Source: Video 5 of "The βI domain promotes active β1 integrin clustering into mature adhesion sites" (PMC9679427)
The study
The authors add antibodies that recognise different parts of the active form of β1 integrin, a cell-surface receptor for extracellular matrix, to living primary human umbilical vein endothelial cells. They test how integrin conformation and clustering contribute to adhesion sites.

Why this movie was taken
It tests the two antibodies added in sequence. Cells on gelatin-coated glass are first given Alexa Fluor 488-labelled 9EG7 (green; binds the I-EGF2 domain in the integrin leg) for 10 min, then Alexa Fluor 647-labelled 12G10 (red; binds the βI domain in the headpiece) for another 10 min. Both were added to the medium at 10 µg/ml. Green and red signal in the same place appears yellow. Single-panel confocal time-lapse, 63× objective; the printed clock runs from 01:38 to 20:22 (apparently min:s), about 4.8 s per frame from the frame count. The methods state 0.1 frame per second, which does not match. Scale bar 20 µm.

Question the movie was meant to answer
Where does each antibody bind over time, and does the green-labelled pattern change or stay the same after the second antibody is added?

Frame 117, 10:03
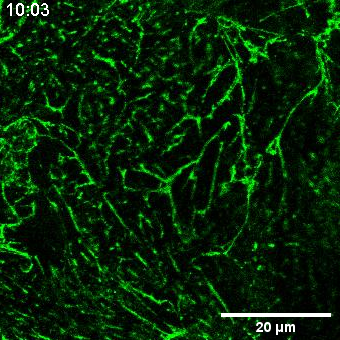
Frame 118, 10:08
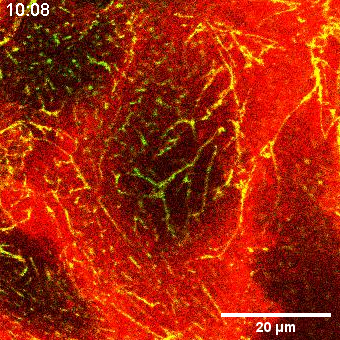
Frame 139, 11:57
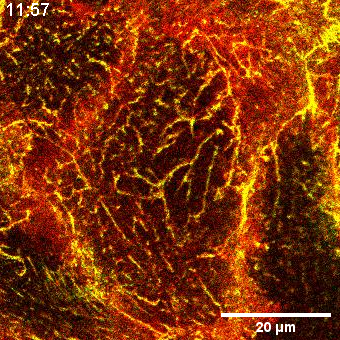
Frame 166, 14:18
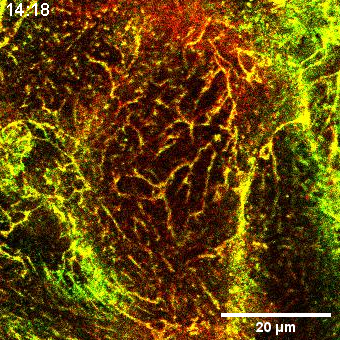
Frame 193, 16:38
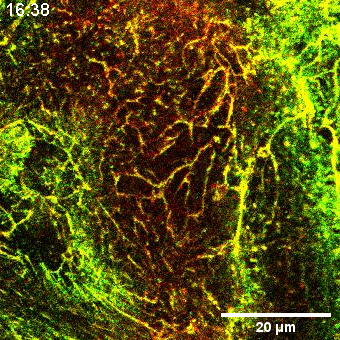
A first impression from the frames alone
9EG7 surges at cell borders only after 12G10 arrives, as grainy sheets rather than adhesion streaks. Seen: 9EG7 is nearly flat at the margins from about 08:00 to 10:03. After 12G10 appears it climbs for minutes and turns from thin lines into broad, grainy, 9EG7-dominant zones, while the sharp central streaks hardly change. Known: leg extension and headpiece opening are coupled, and 12G10 favours the open headpiece. Inference: 12G10 may extend integrins that were bent or out of adhesions on border membrane, exposing leg epitopes to leftover 9EG7. The sheet-like texture suggests a diffuse membrane pool rather than matrix-bound clusters. Alternatives are lamellae spreading or thickening into the section, mixing of leftover 9EG7 by the second addition, and a changed green-channel setting, though a setting change should brighten the centre too.

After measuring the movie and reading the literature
Second integrin antibody boosts first one's border signal
In one movie of living endothelial cells, an antibody to the leg of β1 integrin nearly stopped accumulating, then brightened strongly in the outer zones of the cells over the minutes after a second, head-opening antibody was added, while the cell centre gained much less.

What is seen, in one movie and one field: 9EG7 alone outlines thin adhesion streaks and nearly reaches a plateau in ten minutes. After 12G10 appears, green signal steepens in 5 of 5 border regions and not in the 2 central or flat ones. The stage had shifted by about 1.2 µm, so I registered the frames first; the top-right margin then went from a slope near zero to 24 grey levels per minute, the centre from 3.9 to 1.1. The zones fill in: top-right median 22 to 178, CV 0.97 to 0.30.

The first reader's wording needs narrowing. Lines at the borders brighten too, and orientation coherence rises at two of the margins. The centre's background triples by the end, from 9 to 26. Two steps, at frames 118 and 145, are probably focus events, although the signal also climbs steadily between them.

What is untested is the cause. No movie follows 9EG7 alone beyond ten minutes, and there is no buffer, IgG or wash-out control for this movie. Other movies give indirect help. Video 1, 9EG7 alone, reaches ten minutes without sheets. Video 2, with the order reversed, fills granular borders within minutes of 9EG7 arriving, though its gain follows the first red pattern only weakly (r 0.33-0.42) against about 0.6 here. Dye conversion is unlikely: red faded from 127 to 41 in Video 2 before 9EG7, with green near 3.

I favour cooperative binding, at about 60%: 12G10 holds the headpiece open, which favours extension and exposes the leg epitope to leftover 9EG7. On suspension cells, extending α5β1 with 9EG7 and SNAKA51 raised 12G10 affinity from 205 to 0.7 nM, the same coupling tested in the other direction. SNAKA51 borders are bright after 12G10 in Fig S2A, and TS2/16 gives bright 9EG7 borders in Fig 1E. Fig S3, where Methods describe a wash, is mixed: borders are mainly red with 9EG7-Fab, but a dense yellow meshwork remains with intact 9EG7. That leaves room for redistribution or margin remodelling, and focus certainly contributes.

The paper prints the effect without discussing it. The Fig 3C merge shows borders turning green-yellow, while enlargements and text deal with stable central adhesions; Figs 1D and S1 are read as lost clustering. The result is a new case of a known kind: expected allostery, seen regionally and live, with a caution that 9EG7 signal after 12G10 may be partly induced by 12G10.

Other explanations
1. Focus/stage shift bringing more border or dorsal membrane into the section (15% as main cause; likely contributor). For: 6.7-px shift, steps at f118 and f145. Against: steady climb of 12 levels/min between the steps, streaks still resolved, V2.
2. Margins spread, thicken or retract, or 9EG7-bound integrin relocates from adhesions (13%). For: borders remodel; streak contrast falls; washed intact 9EG7 still gives dense border meshwork in Fig S3; paper reports dismantling by 12G10 and FAK at contacts. Against: mean centre green does not fall while border green rises several-fold.
3. Slow continued 9EG7 binding, or mixing by the second addition (8%). For: no 20-min 9EG7-alone or buffer control. Against: near-plateau before, sharp change of slope after; V2 borders fill within minutes of 9EG7.
4. Alexa 647 photoconversion or bleed-through (2%). Against: V2 red fell 127 to 41 with green near 3 before 9EG7; V4 untransfected corner red 124 to 58, green 8.5 to 6.8. The two V4 lower-right patches rise slightly (11.3 to 14.1 and 14.6 to 15.0) with streaks entering.
5. Gain or display change (2%). Against: centre 31.3 to 30.6 while the right track goes 35.6 to 69.2 by f139.

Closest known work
PMC9679427 (opened, source): the pattern is visible in Fig 3C, Figs 1D/1E/S1 and V2, but is not described or measured.
PMC5331762, EMBO J 2017 (opened at the 9EG7 and 12G10 passages): nearest mechanism. Same coupling of leg extension and headpiece opening in α5β1; differs in being measured in the opposite direction, with Fabs, on suspension K562 cells, without localisation or time course.
PMC8730728 and PMC5076510 (abstracts only): kinetics of integrin states; allosteric antibodies and fibronectin complexes.
Left as new: the regional time course in adherent endothelial cells, in one movie. Seven searches found no imaging precedent; pay-walled antibody papers were out of reach, so absence is weak evidence.

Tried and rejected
Video 1 as first half of Video 5: different field. Duplicate frames: none. Unregistered ROIs across f117-118: repeated after registration. Photoconversion/bleed-through: V2 and V4 against it. Gain change: flat centre. Orientation coherence as proof of sheets: failed, mixed sign. Fixed streak mask for central stability: unreliable late, correlation about 0.6.

